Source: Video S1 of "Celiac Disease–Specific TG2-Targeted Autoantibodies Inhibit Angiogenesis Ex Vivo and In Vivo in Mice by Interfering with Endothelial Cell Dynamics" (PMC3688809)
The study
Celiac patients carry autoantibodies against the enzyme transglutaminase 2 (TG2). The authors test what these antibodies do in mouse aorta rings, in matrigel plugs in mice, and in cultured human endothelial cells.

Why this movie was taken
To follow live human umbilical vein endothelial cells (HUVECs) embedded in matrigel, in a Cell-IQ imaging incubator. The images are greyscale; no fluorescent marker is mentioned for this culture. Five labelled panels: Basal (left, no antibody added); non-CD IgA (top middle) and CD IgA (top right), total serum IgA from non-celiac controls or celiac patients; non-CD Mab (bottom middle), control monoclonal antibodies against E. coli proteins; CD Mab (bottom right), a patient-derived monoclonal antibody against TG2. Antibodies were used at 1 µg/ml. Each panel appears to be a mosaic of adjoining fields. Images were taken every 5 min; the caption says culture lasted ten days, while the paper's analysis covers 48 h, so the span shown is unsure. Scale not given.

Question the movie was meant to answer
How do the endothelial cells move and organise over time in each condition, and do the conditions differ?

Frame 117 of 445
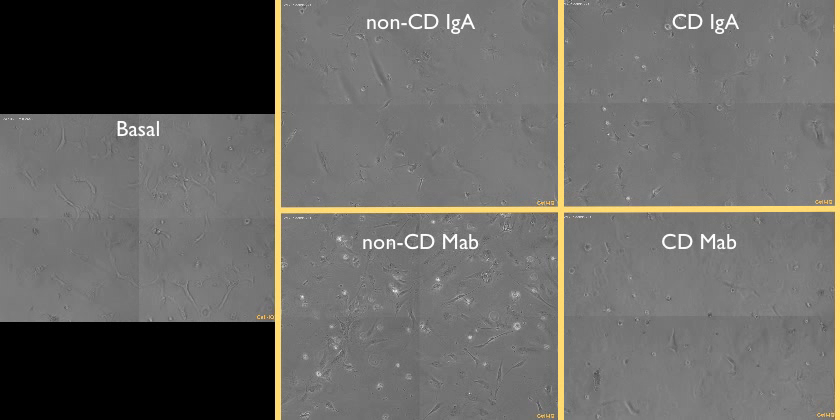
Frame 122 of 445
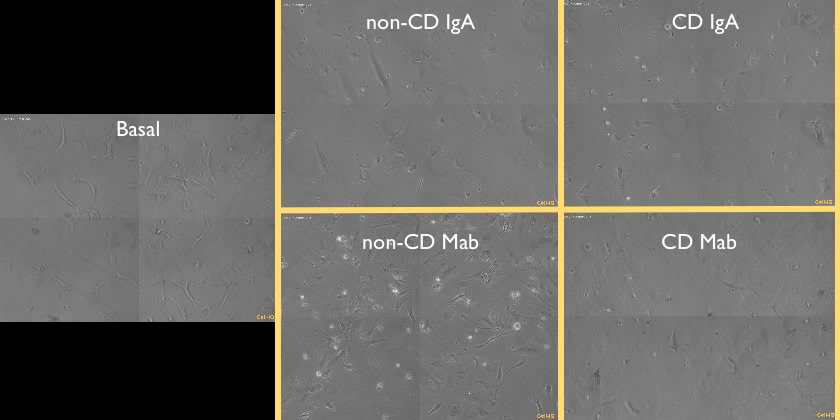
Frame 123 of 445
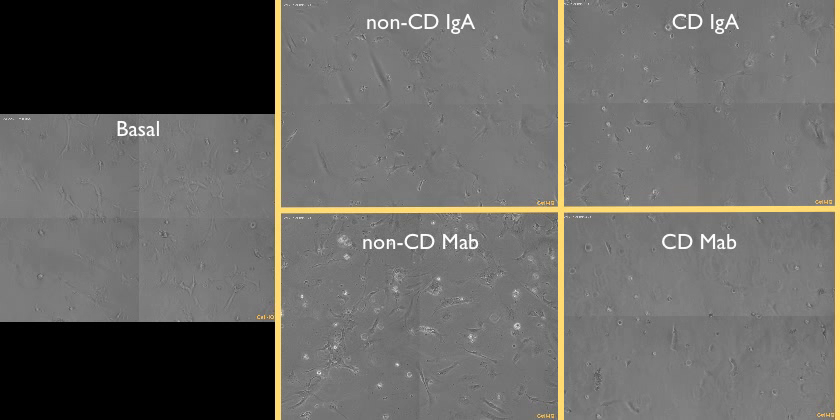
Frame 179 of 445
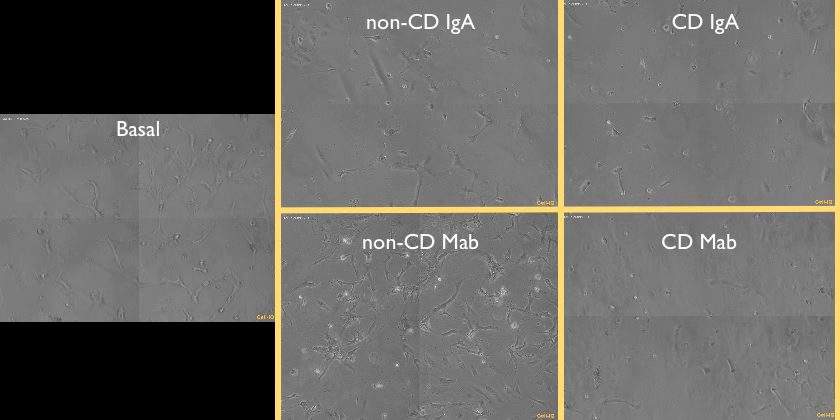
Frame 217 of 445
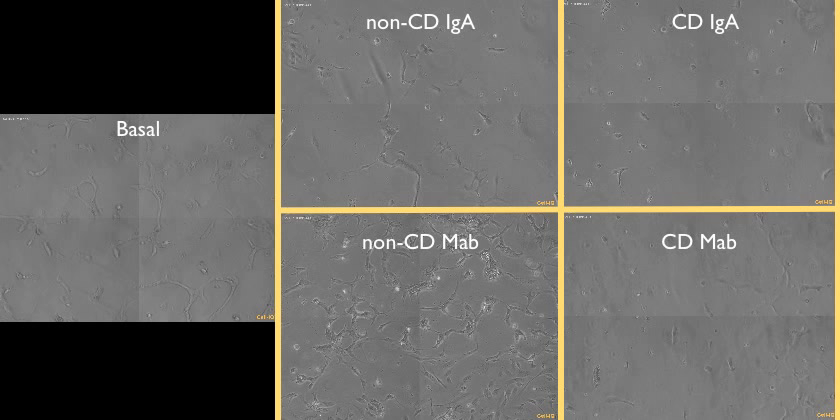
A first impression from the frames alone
A bright particle stays fixed while cords form, pull back and re-form around it. Seen: a small bright body keeps almost the same place on the contact sheets from about frame 117 to about 330. Over the same pictures, neighbouring clusters elongate, fuse and withdraw by a cell length or more. It is absent before the field step, so it is probably in the specimen rather than on the optics. Inference: if it is embedded in the gel, the matrix there is hardly displaced over days, so cells may crawl along one another or along fixed tracks rather than reel in the gel. This would weaken my repeated explanation by matrix traction. If it lies on the dish floor or above the gel, it says nothing about traction.

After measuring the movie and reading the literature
A bright speck stays put beside moving cords
One small bright body in a control culture stays within about 3 pixels while vessel-forming cells build and dismantle cords beside it, but its depth and identity are unknown and only 9 of 22 such bodies stayed that still for long, so it cannot tell us whether the cells pull on the gel.

What would decide the question cannot be tested here: there is no focus stack, no death marker and no embedded bead. What follows concerns one body in one culture.

The observation holds. After the non-CD Mab field is replaced at frame 117, a small bright body near the centre can be followed to about frame 353, with an rms displacement of 1.44 pixels and a maximum of 2.8. Meanwhile a cord assembles against its left side, touches it and withdraws, and another reorganises nearby. It is absent before the field change, drifts slowly and later fades, so it is in the specimen and not on the optics or in the overlay.

Two details change its meaning. First, it is one of 22 bright bodies present at frame 117. Nine of 22, this one included, stay within 5 pixels for at least twelve picture updates; six go further, and seven are lost early. My first set of companions had been chosen from long tracks and overstated the stillness. Second, the body is not constant: at frames 307-332 it dims to a mottled disc, with a partial recovery at 317, while panel sharpness is unchanged. One companion is plainly a ring-shaped rounded cell and also stays within 5-8 pixels to frame 253, so immobile cells are part of this scene. The body itself is much smaller, 1.6-3 pixels across, which favours a remnant or debris over a whole cell. That it is cellular is inferred, at about 60%.

The mechanical inference does not follow. A body of unknown depth does not report gel strain. Among eleven selected bodies, steps are correlated (0.25), but equally within and between mosaic tiles, so part is panel-wide jitter; path similarity does not fall significantly with distance (p 0.13). This is too small a test to exclude strain. Patch matching gave no usable cord speed: 23 of 150 patches matched, and those moved only 1 pixel per update, like the body itself. The contrast with the cords is therefore visual, not measured.

The source paper counts immobile (about 26%, Fig. 3C) and apoptotic cells (about 20%, Fig. S2) in this culture, so a still, bright body is expected, though those counts do not identify this one. I found nothing there on gel displacement. Elsewhere, HUVECs on Matrigel are reported to move together with the gel, and embedded microspheres have shown endothelial displacement of soft fibrous matrices. The bead test is a sound idea already used in related systems. This speck neither supports nor weakens matrix traction. Low interest.

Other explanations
(1) Inert debris or inclusion embedded at cord depth, reporting low matrix displacement (about 12%). FOR: maximum 2.8 px while touched by a cord; small size. AGAINST: late dimming; 6 of 22 companions moved more than 5 px. (2) Debris on the dish floor, above the gel or in another plane (about 22%). FOR: cords pass without dragging it; small size; dimming could be this one body leaving focus. Neither confirmed nor excluded. (3) Optics or overlay artefact (under 3%). AGAINST: absent before the field change, drifts, fades; text overlay pixels measure rms about 0-0.6. (4) The small shifts are real gel strain (about 3%). FOR: several central bodies shift right to f148 then left. AGAINST: path similarity does not fall significantly with distance (55 pairs of 11 selected bodies, rho -0.14, permutation p 0.13); step correlation is equal within (0.26) and between (0.24) mosaic tiles and above the shuffle limit 0.06, so part of the motion is panel-wide jitter. The test is too small to exclude strain.

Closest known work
Nearest for the best explanation: PMC3688809 (opened), same culture, counts immobile and apoptotic cells; does not use them as gel markers. Nearest for the mechanical question: PMC6834294 (opened, passages), whose movie S5 legend notes co-movement of HUVECs and gel as they remodel Matrigel; differs in that cells are seeded on top, and it reads opposite to the first reader's suggestion. PMC10797481 (opened, passages): embedded microspheres show endothelial displacement of soft fibrous matrices up to 250 micrometres and negligible displacement in stiff ones; a bead test in another matrix. PMC6946139 and PMC10563152: search openings only. Left as new: only the position record of this one body, which carries no mechanism.

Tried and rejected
Cord speed by patch matching: a synthetic (3,-2) px shift was recovered, but only 23 of 150 real cord patches matched above ncc 0.6 (median 0.38) and those moved a median 1 px, no more than the body itself; matches favour unchanged patches, so no measured contrast in speed between body and cords is claimed, only the visible change in cord shape. Automatic distance to nearest cord: contaminated by the body's own halo, not used. Coherent gel strain: not significant. Global shift at f117: none. Timestamps: unreadable. First companion list: selected for long tracks, replaced by the unselected count. Overlay pixels picked up by the detector were ignored by position. Persistent dead cells in tube assays: no direct paper found.

